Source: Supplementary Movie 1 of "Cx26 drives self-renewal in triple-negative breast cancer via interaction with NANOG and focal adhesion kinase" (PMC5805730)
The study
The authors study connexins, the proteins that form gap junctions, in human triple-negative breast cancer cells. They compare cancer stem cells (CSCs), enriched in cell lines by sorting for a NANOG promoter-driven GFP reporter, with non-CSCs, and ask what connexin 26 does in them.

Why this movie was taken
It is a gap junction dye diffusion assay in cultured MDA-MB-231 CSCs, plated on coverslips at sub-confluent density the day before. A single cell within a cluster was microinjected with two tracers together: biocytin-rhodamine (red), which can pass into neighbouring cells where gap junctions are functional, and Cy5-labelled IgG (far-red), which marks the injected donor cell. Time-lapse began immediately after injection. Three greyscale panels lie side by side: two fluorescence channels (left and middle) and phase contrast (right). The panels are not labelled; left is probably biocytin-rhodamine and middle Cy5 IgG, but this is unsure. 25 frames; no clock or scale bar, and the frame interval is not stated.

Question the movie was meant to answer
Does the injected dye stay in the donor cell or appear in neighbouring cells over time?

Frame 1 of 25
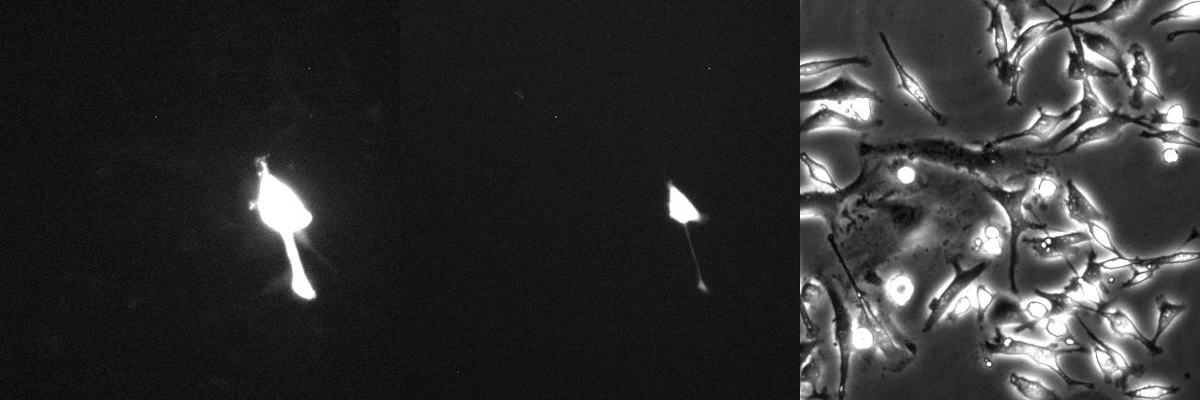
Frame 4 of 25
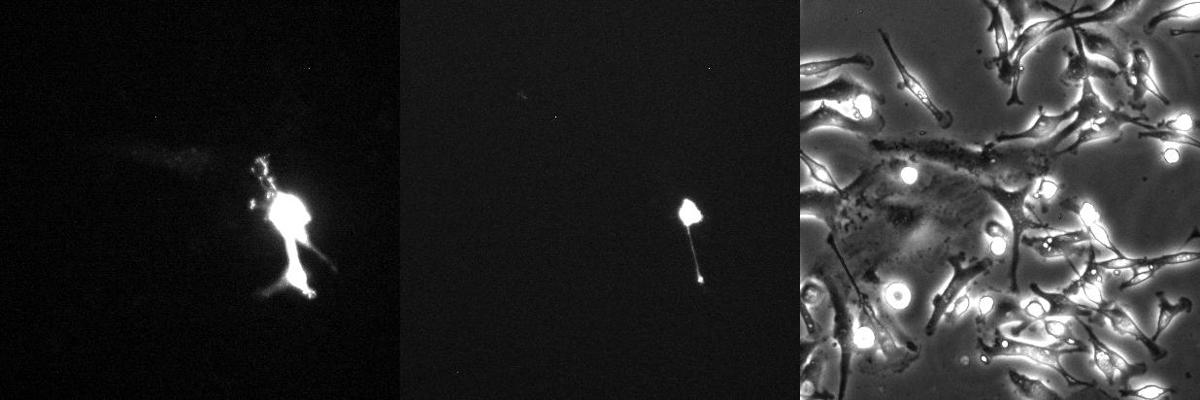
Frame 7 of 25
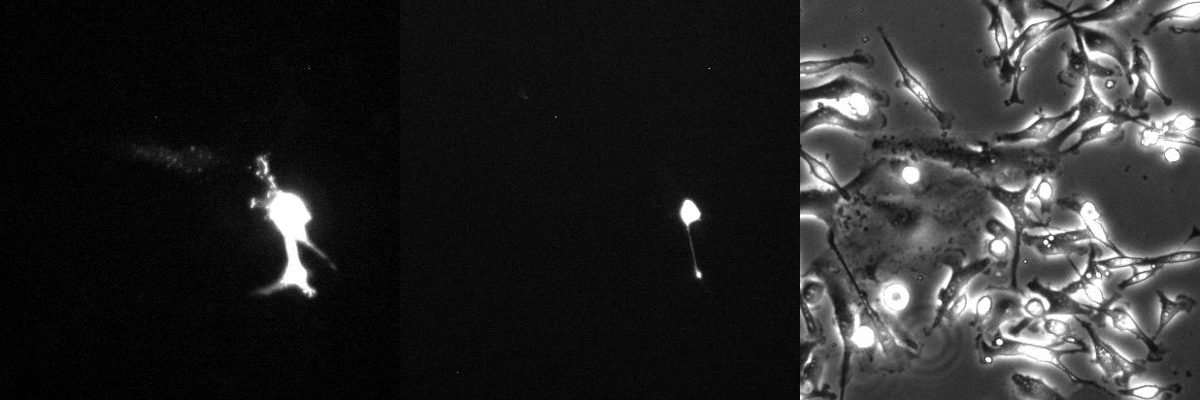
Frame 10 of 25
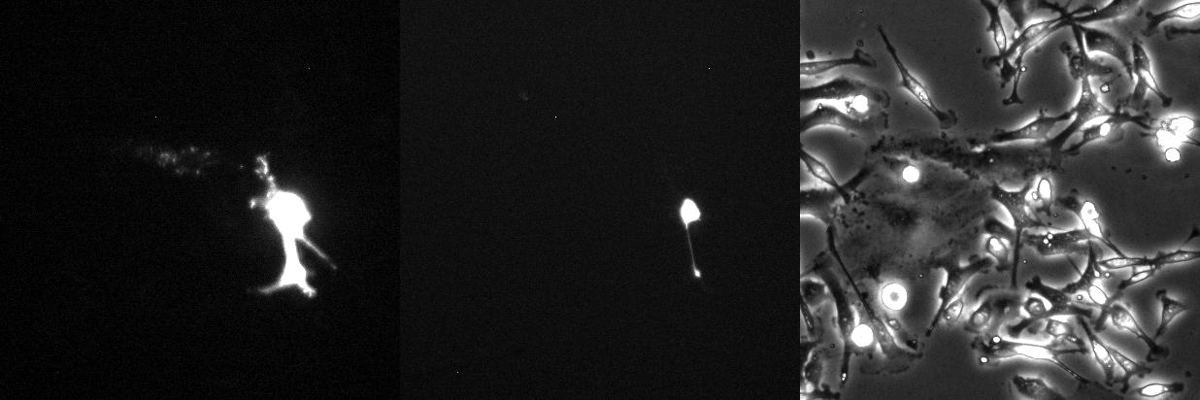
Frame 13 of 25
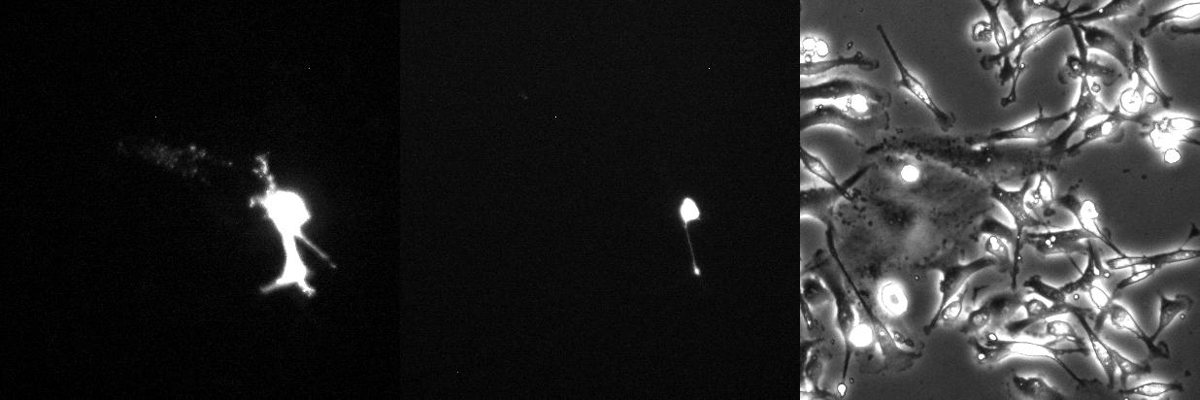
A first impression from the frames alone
One recipient fills mainly after the donor has pulled away from it, then stops while the donor is still full. Seen: the granular cell is almost dark at frame 1. The donor withdraws its angular end by frame 2, leaving beaded strands, and the recipient's haze rises over about frames 2-7, then levels off while the donor remains saturated. Established: diffusion through stable open junctions should continue while a gradient remains. Inference: transfer may run through thin residual strands, or come from a finite store of dye stranded in them, and end when the strands seal or the channels close. Either would make coupling transient and set by donor retraction. Donor saturation hides the true gradient, and sequestration or bleaching could mimic a plateau.

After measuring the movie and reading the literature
Neighbour's dye uptake stops while donor stays full
In one movie of one injected breast cancer cell, one neighbour out of nine cells measured slowly took up a little dye for about seven frames and then levelled off, although the donor and the strands it had left behind were still bright.

This is one donor and one clear recipient in one movie, with no blocker, clock or repeat. The tests that would settle the mechanism (blocking junctions, bleaching the recipient, cutting strands, filming before retraction) cannot be run here.

One cancer cell was injected with a small red tracer and a large far-red antibody. By the second frame it had drawn back, its saturated upper edge moving 25 pixels and leaving beaded, dye-filled strands. One flat, granular neighbour that appears to reach those strands then gained a weak red signal.

The observation holds. The neighbour rises from 1.7 grey levels at frame 1 to 10.0 at frame 8, then stays near 9 until the end. Eight other cells change by at most about one level while it gains six, though two of them and a haze at the donor's foot are ambiguous. A ramp that stops at frame 6.6 fits better than an exponential, but the rate falls from 1.46 to 0.99 per frame before the stop, so 'levels off near frame 7' is safer than 'switches off'.

The interpretation holds in part. Supply probably ended: the donor stays saturated, and one free bead does not fade, although it brightens and is therefore a weak bleaching control. Retraction as the cause is not shown. Only one frame precedes it, and the fitted rise starts at or before that frame. A trapped, unfed dye store is contradicted: the strands keep 33-37 thousand units over frames 2-10 while the neighbour gains about 34 thousand. The strands do not visibly break, and the donor later spreads back without restarting the filling.

The dye appears first as a haze and from frame 4 as puncta around the nucleus. That order favours entry into the cytoplasm followed by packing into organelles. A bead also leaves the strands at frames 5-6 and travels inward, suggesting that fragments may be taken up too. The absent antibody cannot exclude this, because the strands themselves hold almost none.

The paper reports only 'limited' transfer. The nearest work I opened shows blocker-sensitive dye passage through thin tubes in macrophages; internalised junctions and uptake of retraction-fibre vesicles are also known. What is left as new is a single uncontrolled example. I read it as brief, weak coupling lost in an injured donor, and as a caution that an injected cell which withdraws can make coupling look lower than it was.

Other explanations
1. Unfed dye store in the strands (reader's second option). AGAINST: strands hold 33-37k while the recipient gains about 34k over f1-8. FOR: a later fall to 25.6k at f20, but that is after the plateau. About 5%; a store refilled by the donor is not excluded.

2. Strands break or seal. AGAINST breaking: strands still bright after the stop. Sealing at the recipient end cannot be excluded. About 15%.

3. Uptake of strand beads or fragments (migrasome-like, trogocytosis, internalised junctions). FOR: 1 bead seen leaving and moving inward; final pattern punctate. AGAINST as main route: first signal diffuse, and most of the rise comes before the bead arrives. Missing Cy5 is no test: strands hold about 1 Cy5 level against 50-60 red, predicting about 0.15 in the recipient against scatter of about 0.2. About 20%.

4. Uptake of dye spilled in the medium. FOR: background falls over f1-4; the cell may be unusually endocytic. AGAINST: 8 other cells lack a comparable gain, donor side leads, and the rise outlasts most of the background fall. About 8%.

5. Artefact (scaling, glare, focus, bleaching, compression). AGAINST: stable hot pixel, local background, no matching rise elsewhere. FOR: unknown gamma, phase background brightening late, possible focus change. About 7% for the plateau shape; the rise itself is real.

Figures are rough because the rivals overlap.

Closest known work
NEAREST OPENED: PMC5709493 (passages). Dye injected into HIV-infected macrophages spreads to tube-connected cells, Cx43 lies at tube ends, and a blocker reversibly stops it. Same: small dye reaching a cell through thin links. Differs: macrophages, blocker control, no retracting donor and no levelling off while the donor is full. Left as new: one uncontrolled example of a brief filling episode in a retracting cancer cell.

PMC5805730 (opened): this movie; limited transfer, no kinetics.
PMC7601615 (opened, passages): Cx43 regulates nanotubes in breast cancer lines; tubes may arise when joined cells part; MDA-MB-231 makes fewer. No injected donor time course.
PMC7589565 (opened, passages): recipient filling modelled as diffusion from a constant donor; a kinetic benchmark; no retraction in the passages read.
PMC4896261 (opened, passages): junctions are internalised whole into one cell, including when a cell becomes migratory, and move inward. Possible basis of stop and bead; connexin label, not dye.
PMC11473597 (opened, passages): vesicles on retraction fibres are engulfed by neighbours and pass on content. Resembles the bead.
PMC3819673 (abstract only): tracer microinjection typically takes several minutes. PMC7504508 (abstract only): calcium-dependent uncoupling of a stressed cell.

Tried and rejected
First recipient region was misplaced (y180-212) and replaced in a check. Gain drift: hot pixel shows no trend. Clipping at zero: corrected, changes under 0.3. Cy5 absence as proof against bulk or vesicle transfer: rejected, too insensitive. Unfed strand store: rejected by signal budget. Bleaching balance: disfavoured by the bead, an imperfect control. Abrupt stop: narrowed to levelling off near f7, since the rate falls first. 'Only one cell fills': narrowed to one clear case of nine. Onset at retraction: not testable with one earlier frame. Absolute time: not available.

